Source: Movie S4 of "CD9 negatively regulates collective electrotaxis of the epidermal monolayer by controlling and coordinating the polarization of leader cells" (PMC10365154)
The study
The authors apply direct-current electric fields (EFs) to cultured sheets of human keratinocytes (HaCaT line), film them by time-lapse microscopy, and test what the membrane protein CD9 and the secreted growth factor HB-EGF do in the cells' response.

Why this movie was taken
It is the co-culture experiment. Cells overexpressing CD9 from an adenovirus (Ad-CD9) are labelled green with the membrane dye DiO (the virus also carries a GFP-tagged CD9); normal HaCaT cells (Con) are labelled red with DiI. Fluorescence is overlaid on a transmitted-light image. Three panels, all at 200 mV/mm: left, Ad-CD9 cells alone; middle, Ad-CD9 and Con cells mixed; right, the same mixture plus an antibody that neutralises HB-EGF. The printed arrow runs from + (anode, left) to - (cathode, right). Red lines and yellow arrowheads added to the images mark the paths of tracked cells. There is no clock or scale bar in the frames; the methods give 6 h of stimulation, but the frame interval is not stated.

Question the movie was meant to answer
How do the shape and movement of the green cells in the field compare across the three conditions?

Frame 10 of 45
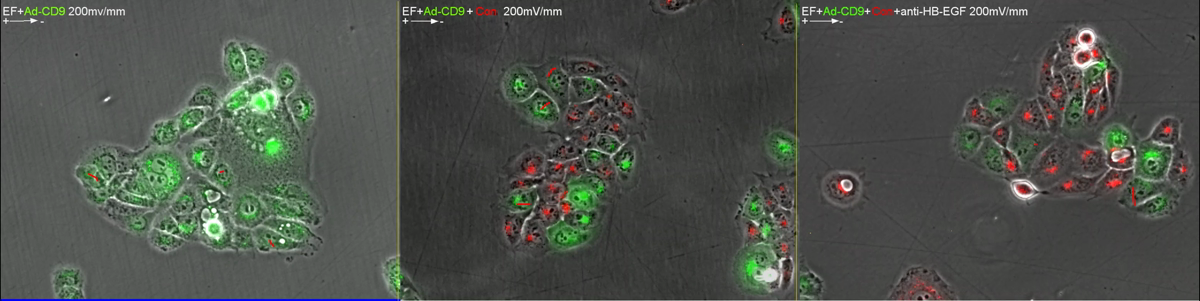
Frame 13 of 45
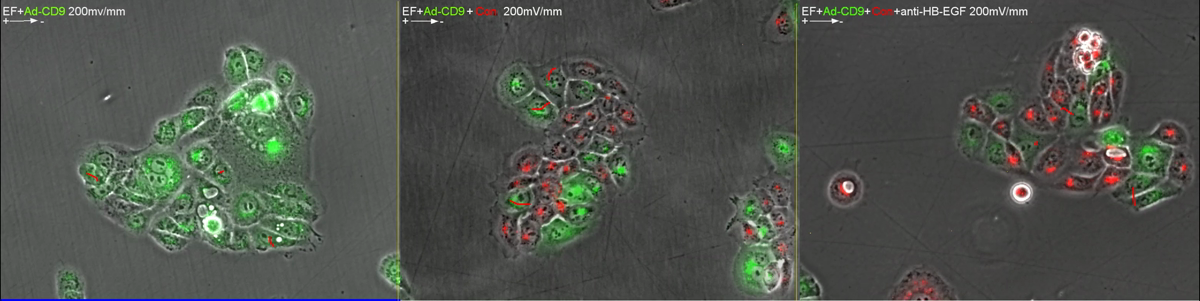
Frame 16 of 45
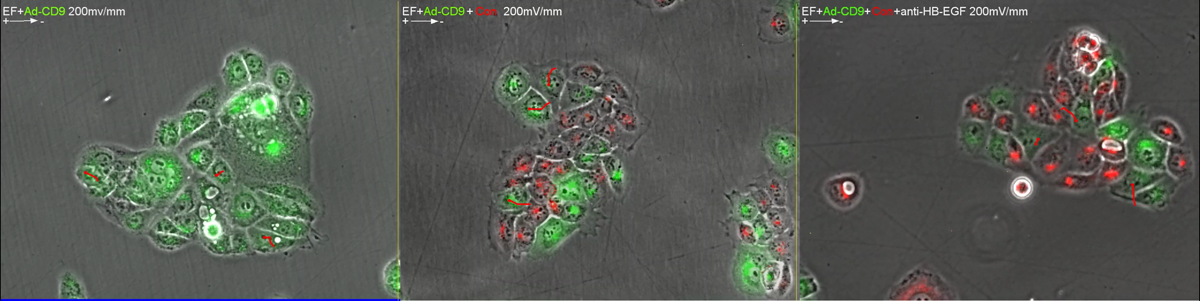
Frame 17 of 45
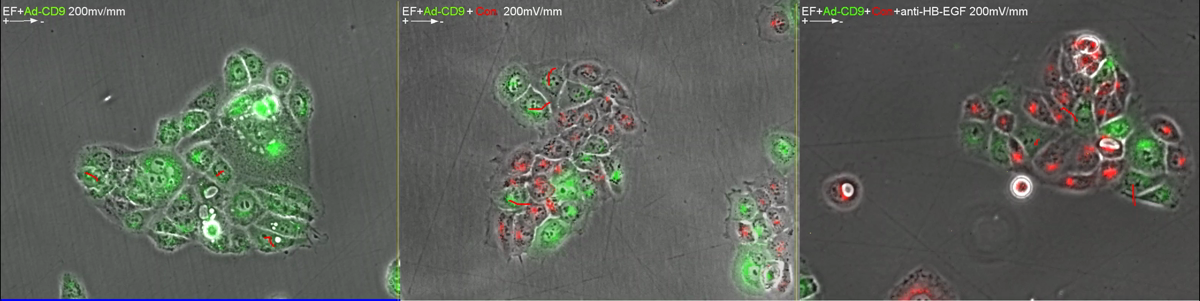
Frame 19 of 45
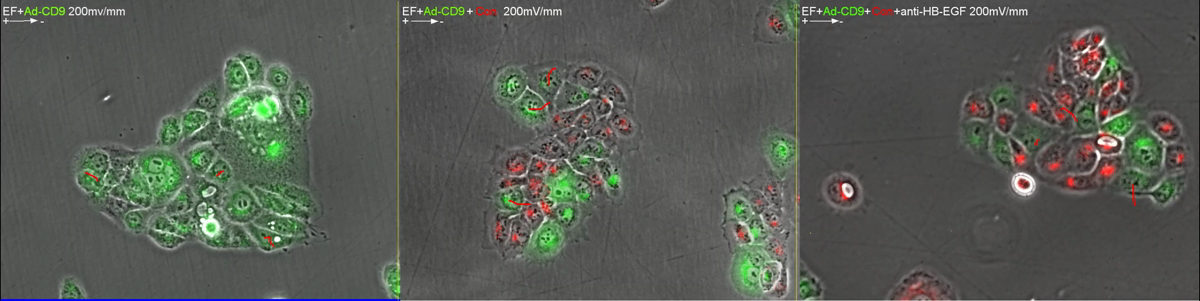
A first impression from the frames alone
The lobe whose anode edge is mostly Ad-CD9 lags, while the half fronted by many Con cells leads. Seen: the upper lobe has Ad-CD9 cells at its anode-facing edge and trails, although one of them spreads a broad flat lamella late. The lower half has Con cells interspersed with a tracked Ad-CD9 cell along that edge and advances about two to three cell widths, shearing the island. Inference: rescue may depend on local composition, with Con cells at the front setting speed, rather than on a uniform pool of HB-EGF in the medium. Lobe shape and load are alternatives.

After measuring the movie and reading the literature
One end of a mixed cell island lags
In one mixed island of normal and CD9-overexpressing skin cells in an electric field, one end advanced about twice as far as the other as the island turned, and within each end the two cell types moved about equally far; why it turned is untested.

The decisive test is missing: composition and position would have to vary independently over many mixed islands, and this movie has one whole untreated mixed island and one cropped. The cause is therefore open.

The source paper reports that keratinocytes overexpressing CD9 regain anodal movement when mixed with normal ones, and credits HB-EGF from normal neighbours. The first reader saw one mixed island advance unevenly and suggested that normal cells at the front set local speed.

Seen: the uneven advance is real in that island. After registration on dish scratches, the upper lobe moved 32 px (11 cells) and the lower half 67 px (13 cells), about 1.7 against 3.5 cell spacings. Fronts level at frame 10 were 43 px apart at frame 45.

Seen: the island turns clockwise by 18-20 degrees. From frame 10 a rigid turn describes 85% of the variation in anodal displacement but only 53% in the vertical, so it also deforms.

Seen: cell type makes no detectable difference. Over 29 cells, allowing for position, CD9-overexpressing cells differed by 0.9 px (95% interval -5.1 to 7.3); a planted 8 px lag was detected. The 3 normal cells at the rear of the lagging lobe moved least, and the fastest of 30 cells after frame 10 was a CD9-overexpressing front cell.

For the reader's idea: more normal cells on the anodal side goes with faster movement (r -0.64), but this vanishes after position (-0.07). With one lobe of each kind, that adjustment could also hide a real regional effect. In the cropped island one large CD9-overexpressing edge cell moved 5 px while four smaller neighbours of both types moved 32-48; size and type are confounded there.

The controls are mixed. Four of six uniform anode-moving islands in movies S1-S3 are uneven by 31-47%, and two turn by 10-19 degrees. Steepness scaled to height and speed overlaps (mixed 1.24, 0.97; uniform 0.08-1.29). Yet by thirds both mixed islands (0.91, 0.74) exceed all six uniform ones (0.01-0.47).

Inferred: a coupled, irregular island turned as it travelled. What turned it, shape, load or a weaker CD9-overexpressing edge, is untested.

Figure 6a shows the same island at 0 and 6 h, without comment on lobes or turning; text and legends do not analyse them; the Figure S5 image could not be displayed. The nearest papers opened describe regional speed differences in uniform electrotaxing sheets and spontaneous cluster rotation. What is left as new is small: one mixed island turning with both cell types moving alike.

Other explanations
1. Con cells at the front set regional speed (about 18%). For: both anode-most cells of the lagging lobe (U1G, U3G) are Ad-CD9, while the leading front is mixed; the raw correlation of displacement with Con fraction on the anodal side is -0.64 / -0.60 (more Con in front = faster). Against: that correlation falls to -0.07 / 0.02 after position, Con fraction within 55 px then has the wrong sign (+0.54 / +0.47), and Ad-CD9 front cells in the lower half are not slower than Con front cells. Position and composition are confounded, one lobe of each kind, so adjusting for position may also remove a true regional effect. 2. Large Ad-CD9 cells act as drags (about 10%): R4G moved -5 px while 4 smaller neighbours moved -32 to -48 and a fifth -19; does not fit the upper lobe, and large L12G in the main island moved -72. 3. Contact or short-range rescue (about 8%): 1 lone Ad-CD9 cell moved -4 px near a moving mixed island; lone cells are less electrotactic anyway. 4. Drift, splice or focus artefact (about 2%): a common shift cannot make cells of one frame diverge.

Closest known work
Nearest: PMC8962779 (opened) and PMC10925272 (opened): velocity in electrotaxing epithelial sheets differs by region because of edges and position. Same: regional unevenness under a uniform field. Different: large uniform MDCK sheets, no mixture. PMC9943890 (opened): free T84 clusters rotate, either direction equally likely; no field or mixture, and large irregular clusters rotate less, which is against a simple transfer to this island. PMC8548211 (opened): wild-type neighbours support growth of EGFR-ligand-deficient cells; not front composition or field. PMC7753989 (opened): same HaCaT pathway, uniform sheets. PMC6110746 (abstract only): followers determine leaders. Left as new: only that one mixed HaCaT island turned with no cell-type difference in displacement; a front-composition rule was found neither in print nor here.

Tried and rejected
Drift as cause. Own cell type as predictor: 0.9 px, CI -5.1 to 7.3, with a planted 8 px effect as positive control; lower half from frame 10, Ad-CD9 9 px faster, p 0.07, n=4 against 9, not claimed. Anodal-side Con fraction: -0.64 / -0.60 raw, nil after position. Purely rigid rotation: rejected, vertical variance 53% only. Uniform islands as null: absolute and scaled gradients overlap, thirds-based unevenness does not, so the null is mixed. S2 tracking kept only 89 of 191 points, so its gradient is weaker evidence. Ad-CD9-alone and anti-HB-EGF islands of S4 left out of ratios because mean motion is near zero or cathodal. A check gave no output and was rerun as a check, which recovered the hand-seeded result (dx -49 px, about 21 degrees).

